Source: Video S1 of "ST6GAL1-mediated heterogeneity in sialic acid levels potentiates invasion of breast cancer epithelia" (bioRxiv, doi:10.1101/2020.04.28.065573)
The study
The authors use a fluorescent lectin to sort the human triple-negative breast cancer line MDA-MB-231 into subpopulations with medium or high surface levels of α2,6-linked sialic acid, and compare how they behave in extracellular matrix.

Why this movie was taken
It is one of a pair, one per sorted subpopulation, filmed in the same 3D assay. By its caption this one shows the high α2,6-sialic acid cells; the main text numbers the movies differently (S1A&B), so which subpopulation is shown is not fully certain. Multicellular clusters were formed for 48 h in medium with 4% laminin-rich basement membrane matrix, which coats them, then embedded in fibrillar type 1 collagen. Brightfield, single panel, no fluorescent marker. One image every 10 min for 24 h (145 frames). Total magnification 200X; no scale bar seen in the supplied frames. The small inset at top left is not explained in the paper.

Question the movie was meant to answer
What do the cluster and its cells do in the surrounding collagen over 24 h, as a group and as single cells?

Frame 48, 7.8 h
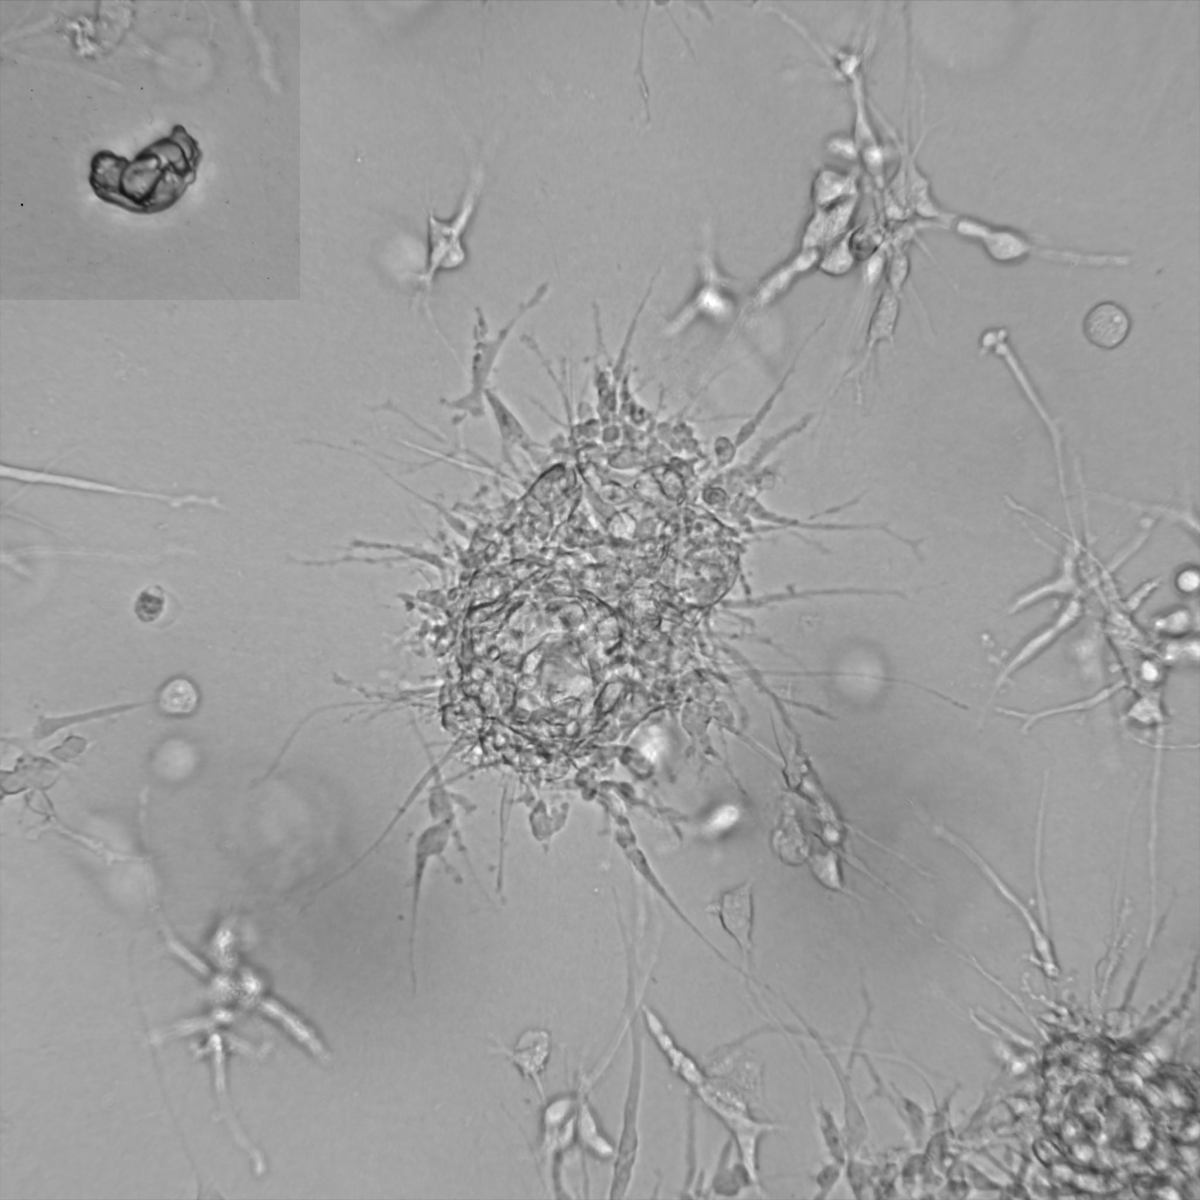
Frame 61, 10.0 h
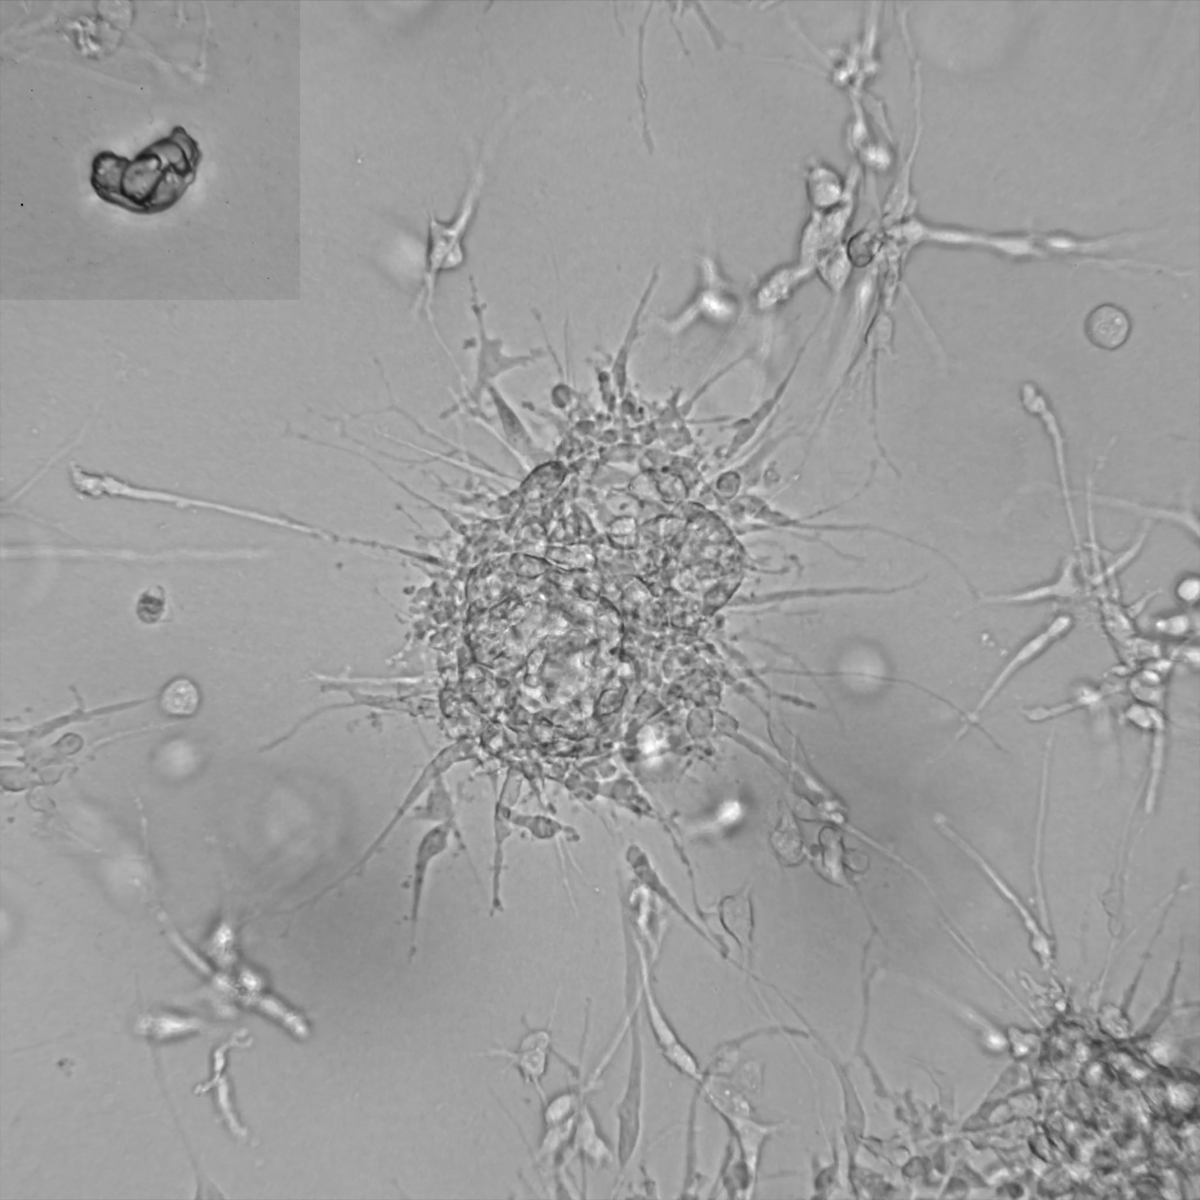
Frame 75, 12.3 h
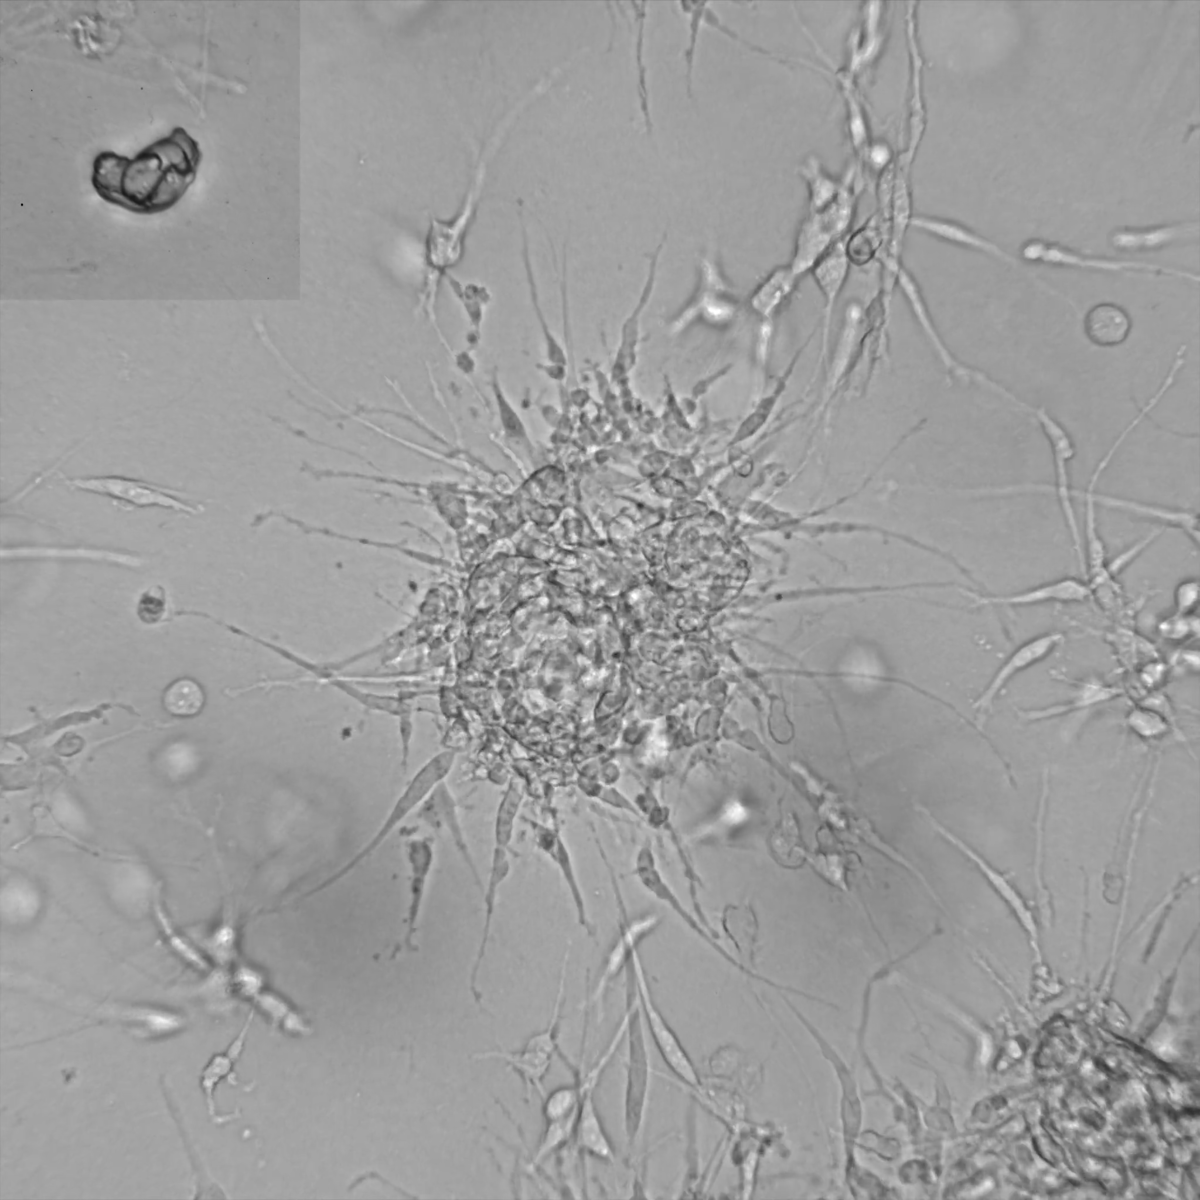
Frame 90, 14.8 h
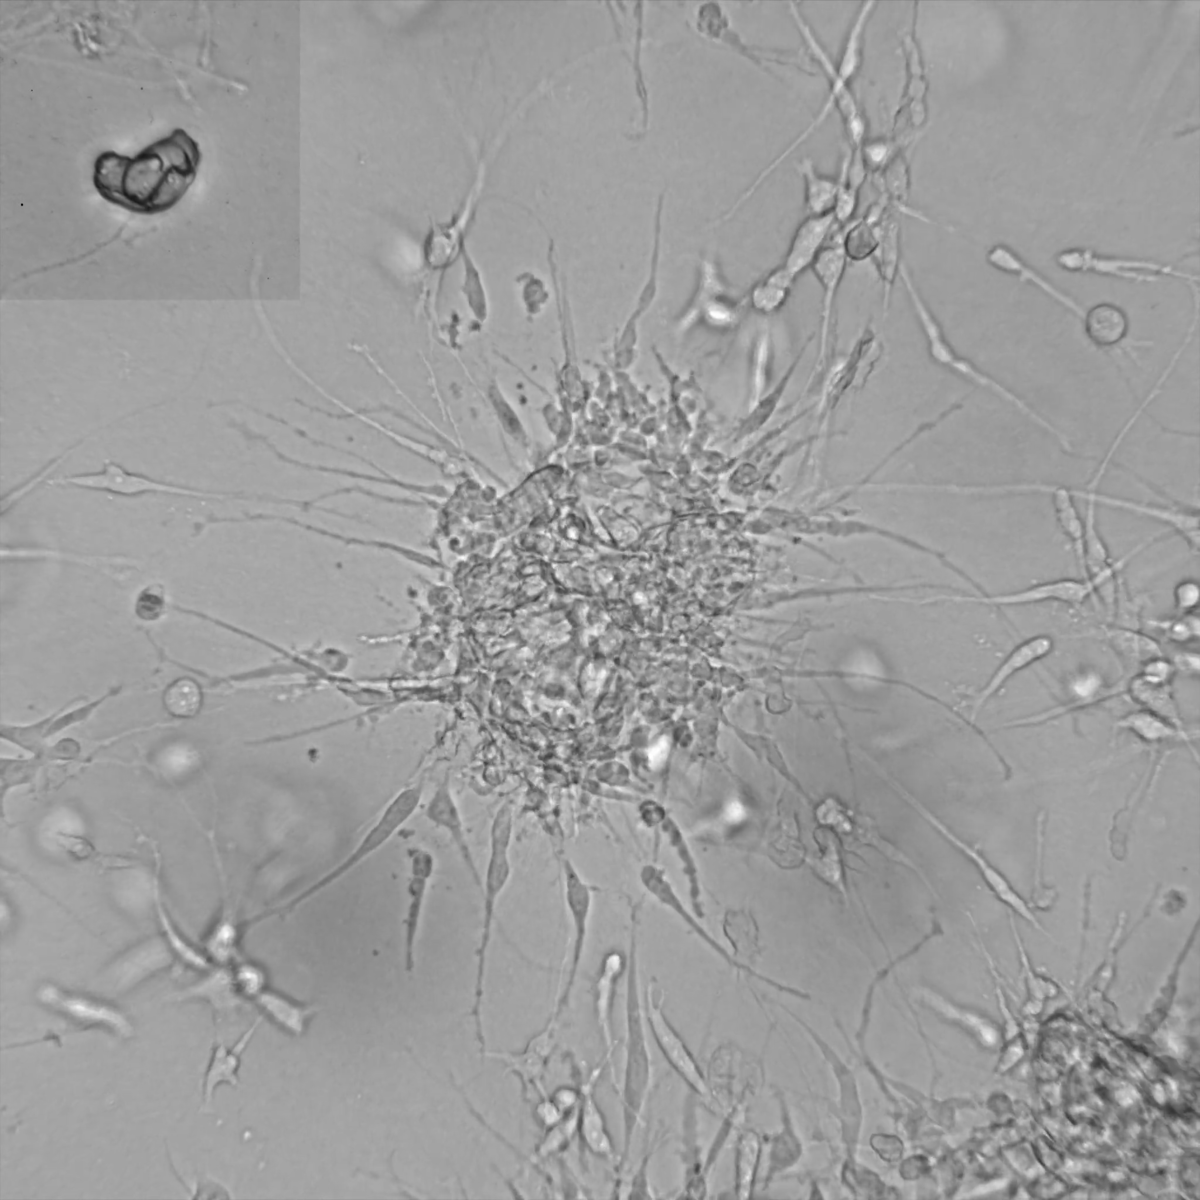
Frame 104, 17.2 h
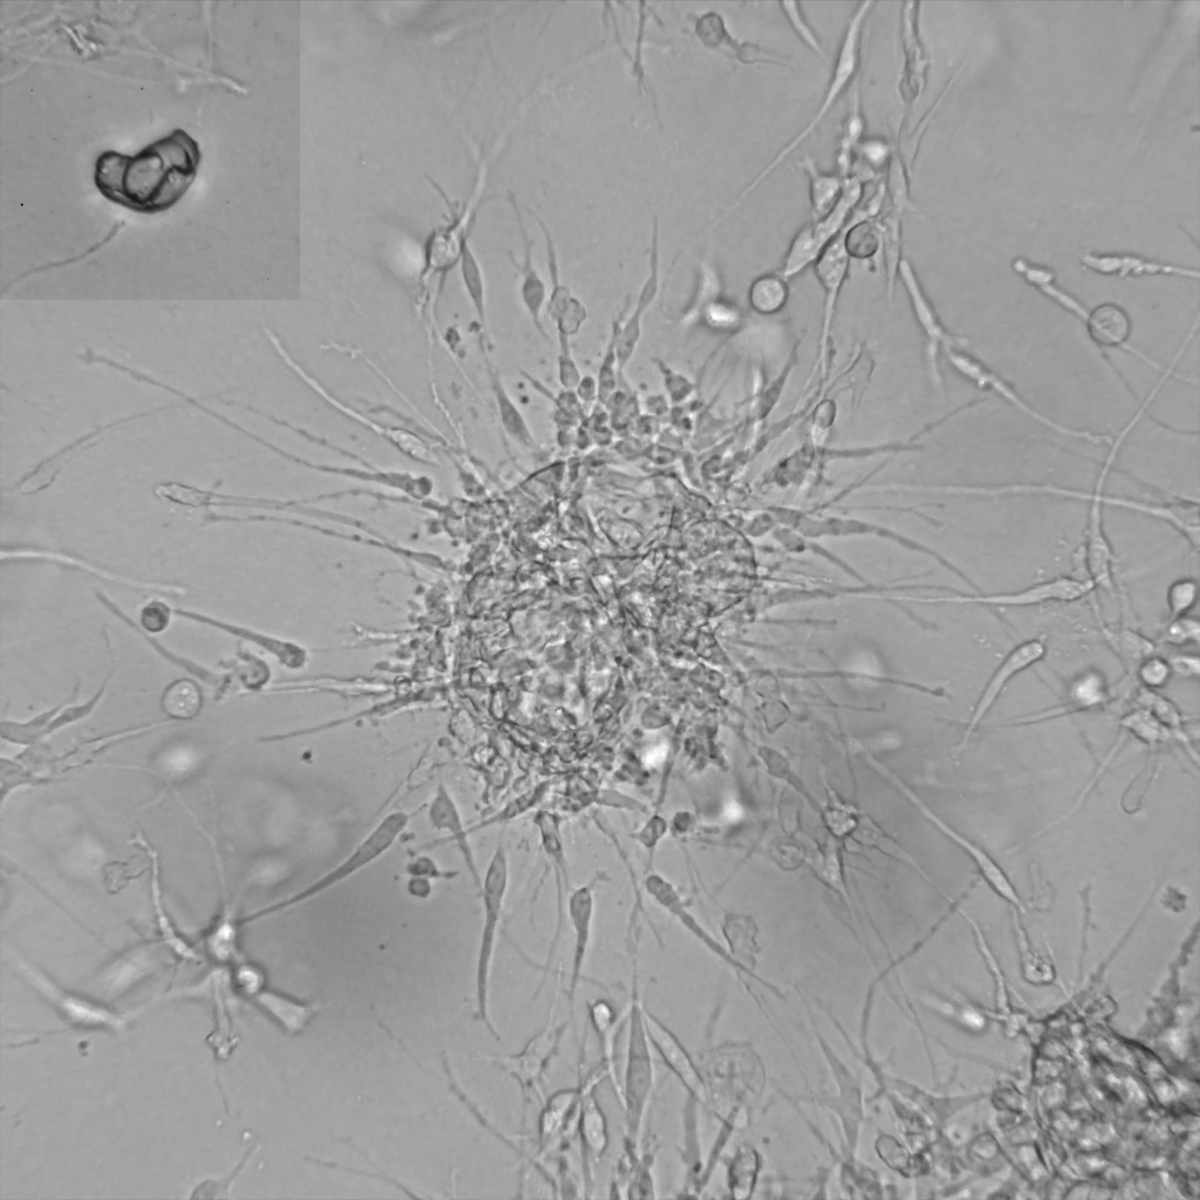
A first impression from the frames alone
The core keeps a sharp outline close to the starting cluster outline while cells accumulate outside it. Seen: a dark, sharp contour bounds the larger lobe by about 7.5 h and the smaller lobe by about 17 h. It stays near the 0 h outline to 24 h although many rounded and spindle cells lie outside it. Known: a laminin coat can remain at a cell-collagen interface, and proteolysed or compressed collagen can keep its shape. Inference: cells may leave through a retained shell or a moulded collagen cavity, so the core neither expands with the invaders nor visibly shrinks as they leave. The background does not predict a lasting interface.

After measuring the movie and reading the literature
Cluster rim moves little while cells leave
In one breast cancer cell cluster the rim swells for about eight hours and then moves outward only slightly (26 of 36 rim patches by 10 pixels or less over the next 16 hours) while cells gather outside it, but brightfield images cannot show whether leftover matrix, a cavity wall or just the edge of the packed cells makes the visible line.

Tests needed to identify a shell or cavity (matrix staining, a z-stack, uncoated clusters) could not be run, and several image tests went against a lasting line. What follows is about geometry, in one cluster.

The question was whether this coated MDA-MB-231 cluster keeps a sharp outline, near where it began, while its cells move into collagen. In part it does. The left and lower margin of the large lobe and arcs of the small lobe lie near the 0 h outline at 24 h, with many cells beyond them. The rim first swells, by about 12 px by flow in 7.5 h and about 20 px in a left-side kymograph, and then slows. From frame 48 to the end, 26 of 36 rim patches moved 10 px or less, against 19 of 36 patches 50 px outside. Flow gives +9 px at the rim and +14 to +16 px outside, and a synthetic expansion was recovered. The gap is modest. Occupied area grew several-fold.

The line itself is weaker than described. Its edge is present at 0 h; its right and upper parts are internal. Its strength exceeds random circles in this cluster only narrowly, and random circles in other movies score as high. Independent fits jump, lasting ridges are not enriched at the rim, and 0 of 36 rim patches keep their pattern to the end. One arc of the small lobe may be conserved.

Among the other movies, the scrambled-control high cluster is similar after frame 48 (27 of 36), medium is not (14 of 36) and knockdown is between (19 of 36). But the scrambled-control rim, followed from frame 1, moved about as far as medium. With one cluster each, no difference between conditions is claimed.

The simplest explanation is that a slow, packed core keeps its shape as cells move out, its optical edge making the line; this is inferred. A retained coat or collagen wall may contribute: clusters are coated, debris is drawn in and the small lobe grows smoother.

The paper does not discuss this edge. It plots increase in cluster size as collective invasion, and Fig 3C shows the edge without comment. Persisting, perforated basement membrane with cells outside is already shown by staining in a near-identical assay (PMC9498339). What is left is a small point: outer-front growth and core expansion may separate, which matters for scoring collective invasion.

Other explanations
A. Retained, perforated laminin/collagen IV coat. For: clusters are formed with 4% basement-membrane matrix; in a near-identical stained assay a perforated sheet lies inside escaped nuclei at 24 h; one long-lived arc. Against: most of the contour is not a conserved line; no marker; no hole or passage resolved. About 0.2.
B. Moulded or compacted collagen cavity wall. For: debris drawn about 26 px in; small lobe smooths. Against: large lobe does not smooth; collagen not imaged; contrast loss seen in 1 of 2 lobes and in none of the 3 other cores. About 0.1.
C. Focal-plane edge, or an outline picked by eye from busy texture. For: single plane; score barely above the best random circle and below some in other movies; fitted paths jump. Against: parts are continuous with the real 0 h boundary. About 0.15.
D. Stage drift or repeated frames: rejected.

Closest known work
Nearest: PMC9498339 (opened). MDA-MB-231BO spheroids coated from dilute Matrigel and put in collagen I: a stained collagen IV/laminin sheet persists with holes and many nuclei outside at 24 h, hole size and number unchanged from 18 h. Same: assay type, related cells, cells leaving through a persisting sheet. Differs: fixed, stained samples; no contour followed over time; no sialic-acid sorting. Left as new here: only a live displacement measurement of the rim in one cluster.
PMC10605924 (opened): live version of the model; collagen is pulled in, and the spheroid edge is said to expand, which is contrary to a fixed rim.
PMC6700745 (opened): same group's parent assay; coat at the cluster surface, initial and final boundary compared as outward collective migration; uncoated clusters break into a small kernel and single cells.
PMC13768457 (opened): inward matrix displacement around MDA-MB-231 spheroids.

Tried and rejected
Tests that could not be run: staining for laminin, collagen IV or collagen; a z-stack; uncoated and protease-inhibited clusters; replicate clusters. Tests that came out against: persistence maps, no rim enrichment; pixel correlation over 14 h in S1, rim 0.06, interior 0.01, outside 0.04; closed-path fit, unstable, frame 90 z 1.9, and shuffled surrogates beaten in every movie, so not specific to S1; fixed-template match, 0 of 36; contour score barely above the random maximum; loss of core contrast as a cavity sign, only in the small lobe. The first drift script failed and was replaced.

